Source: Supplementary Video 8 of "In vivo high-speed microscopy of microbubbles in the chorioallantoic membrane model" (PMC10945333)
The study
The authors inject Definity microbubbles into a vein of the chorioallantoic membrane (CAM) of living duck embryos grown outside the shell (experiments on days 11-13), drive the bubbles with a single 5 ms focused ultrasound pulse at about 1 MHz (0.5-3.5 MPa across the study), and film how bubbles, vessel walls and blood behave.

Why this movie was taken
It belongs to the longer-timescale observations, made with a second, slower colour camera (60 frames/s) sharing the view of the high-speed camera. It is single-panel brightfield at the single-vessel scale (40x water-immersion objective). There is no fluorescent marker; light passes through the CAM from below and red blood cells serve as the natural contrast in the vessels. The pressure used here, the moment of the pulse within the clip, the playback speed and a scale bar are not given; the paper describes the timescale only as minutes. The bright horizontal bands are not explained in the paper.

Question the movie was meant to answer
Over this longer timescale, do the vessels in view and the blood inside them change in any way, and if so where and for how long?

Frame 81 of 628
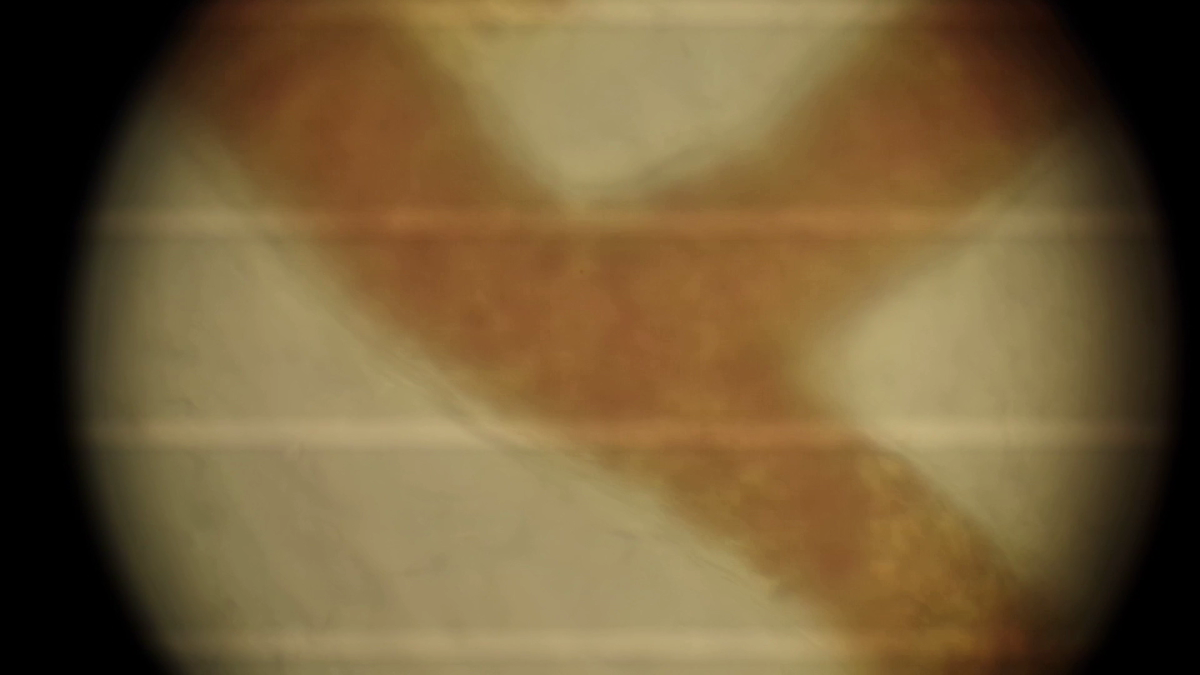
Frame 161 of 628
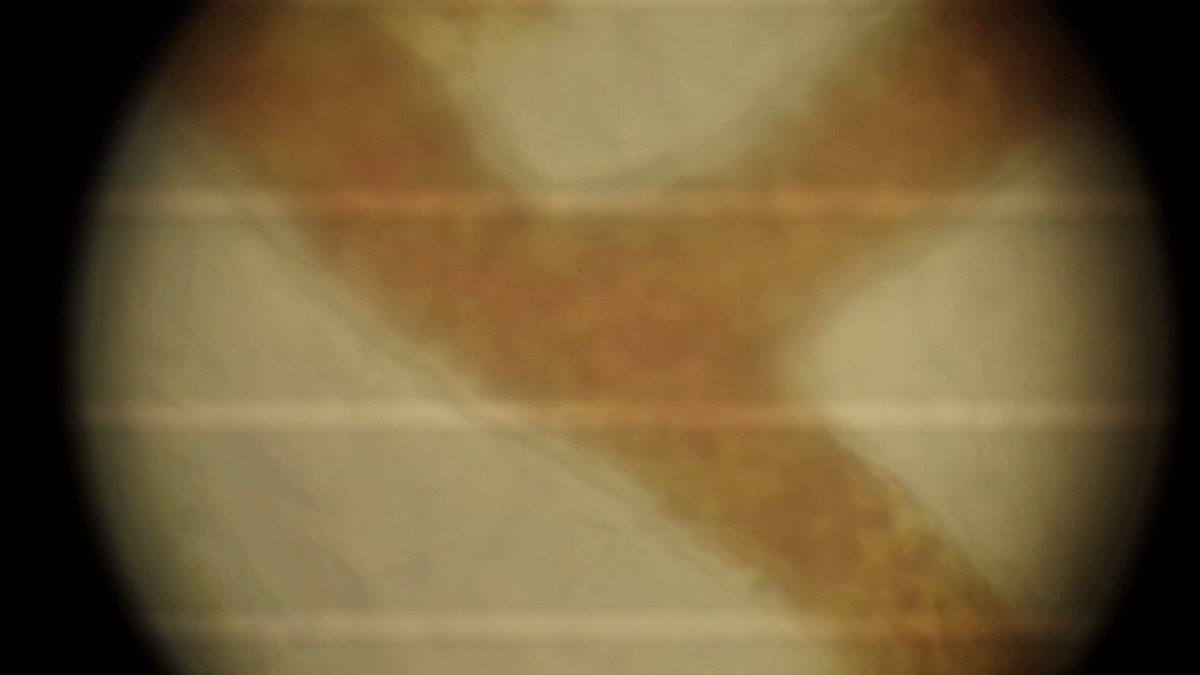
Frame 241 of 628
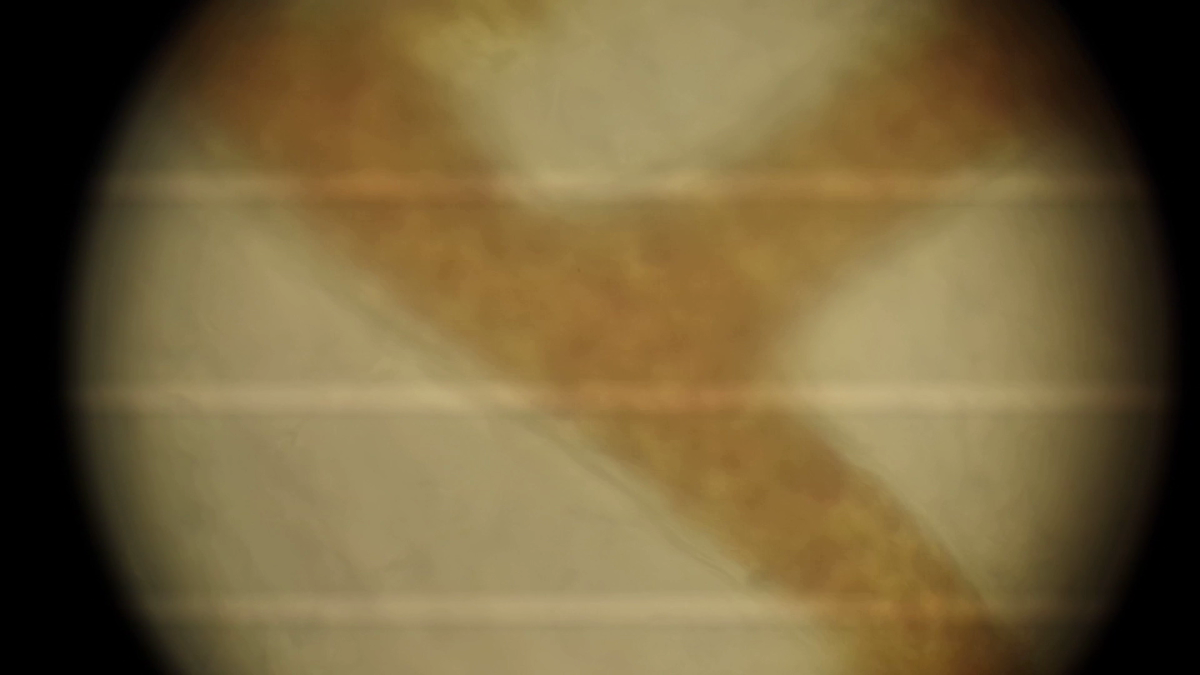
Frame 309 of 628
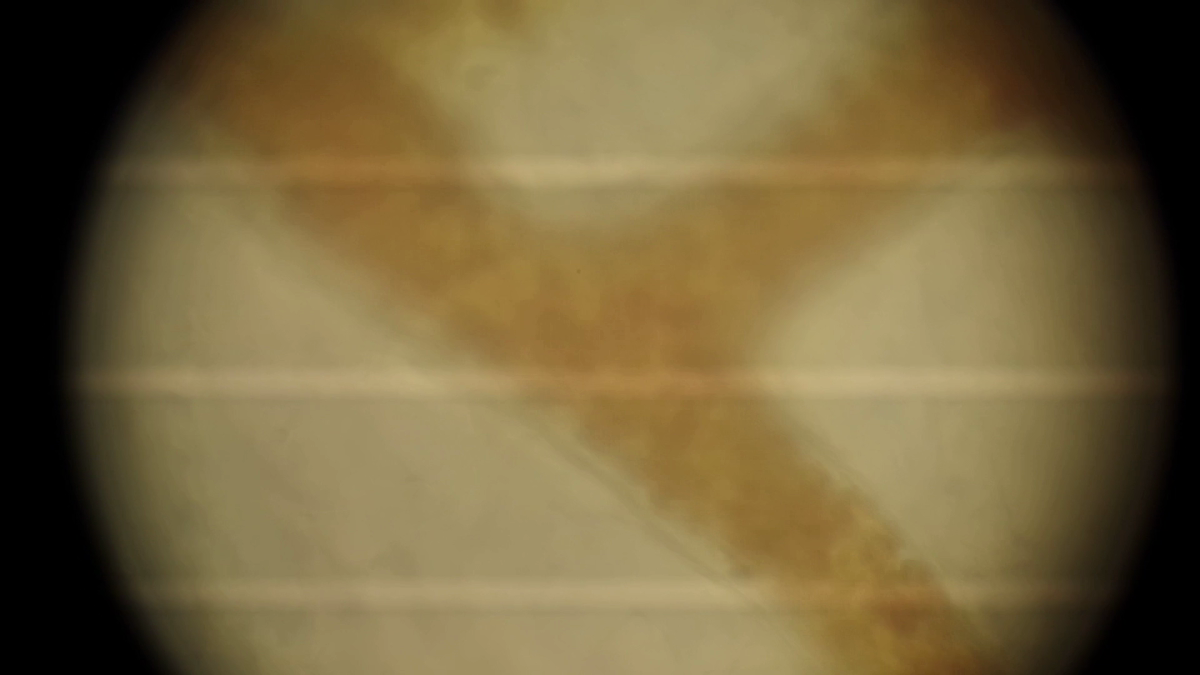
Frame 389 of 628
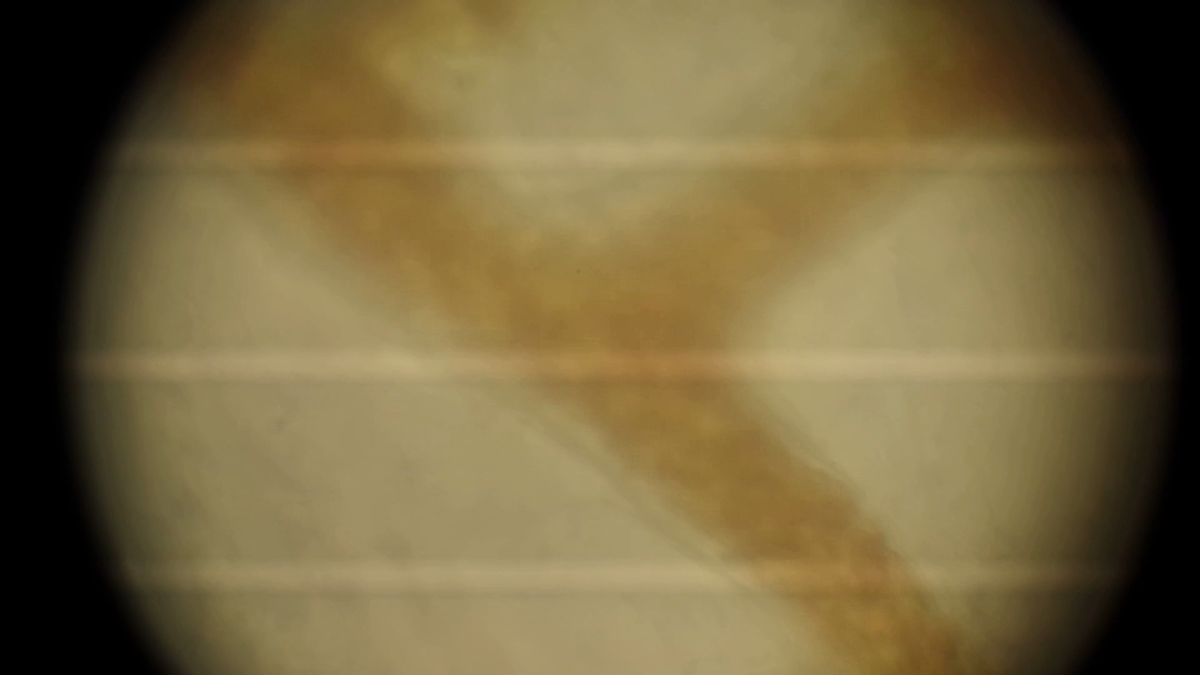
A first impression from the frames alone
The limb next to the suspected leak narrows last and least. Seen: the upper-right limb, junction and lower limb are already narrower at frame 161, while the upper-left limb joins clearly only around frames 309 to 389. It ends near two thirds of its width, against a little under half for the upper-right limb. A constrictor simply diffusing from the visible blood film would be expected to act first on the adjoining limb. Inference: the signal may come through the lumen or along the wall from elsewhere, the upper-left limb may be better supported by pressure, or its wall may be less contractile. Because resistance rises steeply as radius falls, flow may also be redistributed away from the upper-right limb.

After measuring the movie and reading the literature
One stretch of a shrinking vessel narrows late
In one film of a forked vessel shrinking after an ultrasound pulse, the outer part of the branch beside a patch of leaked blood keeps its width longer than the opposite branch does, but the part nearer the fork does not, and the cause was not tested.

What could not be tested comes first. Vessel type, pressure and depth cannot be read from this clip, and two attempts at flow direction disagreed and hardly beat shuffled controls, although the static background was found easily. The cause is therefore open.

The first reader said the limb next to the suspected leak narrows last and least. It is partly so, at one junction in one movie. All three limbs shrink. On 5 of 7 lines across the upper-left limb, width falls below 0.8 of its start later than on all 7 upper-right lines, and on 4 of 7 later than on all 14 lines elsewhere. At frame 309 three upper-left lines keep 0.81-0.89 and three upper-right lines 0.67-0.76. Green and blue channels agree at the line checked.

Several measurements limit this. Fitted onset is clearly late on only 2 of 7 upper-left lines, and one upper-right line is late too. Toward the junction the upper-left limb is not delayed. The limb does not narrow least: lower-right ends at 0.50-0.64 and upper-left at 0.51-0.66; upper-right is the outlier. Absorbance at the vessel centre fades over the same frames in all limbs, though absorbance summed across the upper-left limb lags modestly.

The overlapping blood film was the main suspected artefact. Added to other profiles at its measured strength, it gave no sustained lag, but it can explain the early apparent widening. In the film-free half, 3 of 7 upper-left lines lose half their absorbance at frames 353-413, later than all 14 lines elsewhere (233-313), and 4 of 7 do not lag. The opposite half of those outer lines falls early, so sideways movement contributes to the difference.

I favour a change shared by the whole junction, expressed unevenly because of local wall, support or pressure differences, at about 55%. Image artefact as the main cause keeps about 20%. A constrictor diffusing from the visible film and acting first beside it is disfavoured; a late signal from elsewhere is neither shown nor excluded. My earlier idea of flattening failed in green and blue.

One of three other movies, Video 13, shows unequal narrowing at a junction, but the paper marks a clot and possibly leakage there, so it is no leak-free control.

The paper calls this movie global vasoconstriction from downstream leakage and shows the junction at two times with arrows on one limb. The nearest work opened, PMC9232457, reports ultrasound narrowing of chick membrane vessels. Only the uneven timing between and along limbs is left as new, from one case.

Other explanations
1. Overlapping film, vignette, drift or defocus makes most of the lag. For: the lag lies where film and vignette are strongest; the two halves of outer UL behave oppositely, as a sideways shift would give. Against: synthetic film gives no sustained lag, total width lags, fitted blur in UL does not grow. About 20%.
2. Local effect of the leak on the adjoining wall (relaxed, damaged or less contractile), fading toward the junction. For: position of the lag. Against: one case; LR, with no visible film, ends as wide. About 20%, overlapping the best explanation.
3. Constricting signal from elsewhere reaching outer UL last, through lumen or wall. For: 2 of 7 UL lines have late onset, junction end earlier. Against: one late UR line lies at the junction end, onset errors reach ±81 frames, no travelling front resolved. About 15%.
4. Pressure support or flow diverted from UR. Untested: flow direction not measurable. About 15%, overlapping.
5. Constrictor diffusing from the visible film, acting first beside it. Disfavoured by the lag there, about 5%.
6. Flattening or dilution in outer UL (raised in my first version). Peak-to-width ratio at frame 321 is lower on 7 of 7 UL lines (0.59-0.72) than on all UR lines (0.77-0.86), but overlaps LR (0.62-0.80), and in green and blue UL and UR overlap (0.72-0.87 and 0.69-0.94; 0.98-1.25 and 1.00-1.25). Not supported; withdrawn, about 5%.

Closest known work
Nearest opened: PMC9232457 (passages), ultrasound without microbubbles narrows chick CAM vessels, 77% at 3 min, maximum at 8 min. Same membrane type (chick, not duck) and narrowing; differs in 60 s continuous sonication, slower course, no junction limb comparison in the passages read.
PMC10945333 (source, opened in passages): reports the global narrowing.
PMC9800738 (opened in passages): constriction and dilation of at least 10% after microbubble ultrasound, more severe in smaller vessels.
PMC10405856 (opened in passages): review suggesting vasospasm.
PMC11406265 and PMC7431600: search abstracts only, leads for remote or conducted constriction.
Left as new: only the uneven timing along and between limbs of one junction after a leak, n = 1.

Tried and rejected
- My first version said blood colour fades almost together in all limbs; integrated absorbance in UL lags modestly, so this is narrowed to central absorbance.
- My first version favoured flattening or dilution of outer UL; green and blue did not support it.
- My first version said the film precedes narrowing; onset 33-78 on most lines overlaps the film's rise (excess peaks 51-81), so the order is not established.
- A misread value is corrected: film-free side width at frame 161 is 1.08 and 1.07. That side measure also rose 4-9% in UR and 5% in UL 0.67 at frame 41, so early swelling is not specific to outer UL.
- Flow direction: blood correlation 0.6-1.6 times shuffled null across patches, background 7-16 times; the two methods disagree.
- First kymographs dominated by bright stripes; first registration stripe-contaminated, right background box discarded; late UR blur fits unusable.
- Seven literature searches found no report of unequal limb timing at such a junction; not proof of absence.

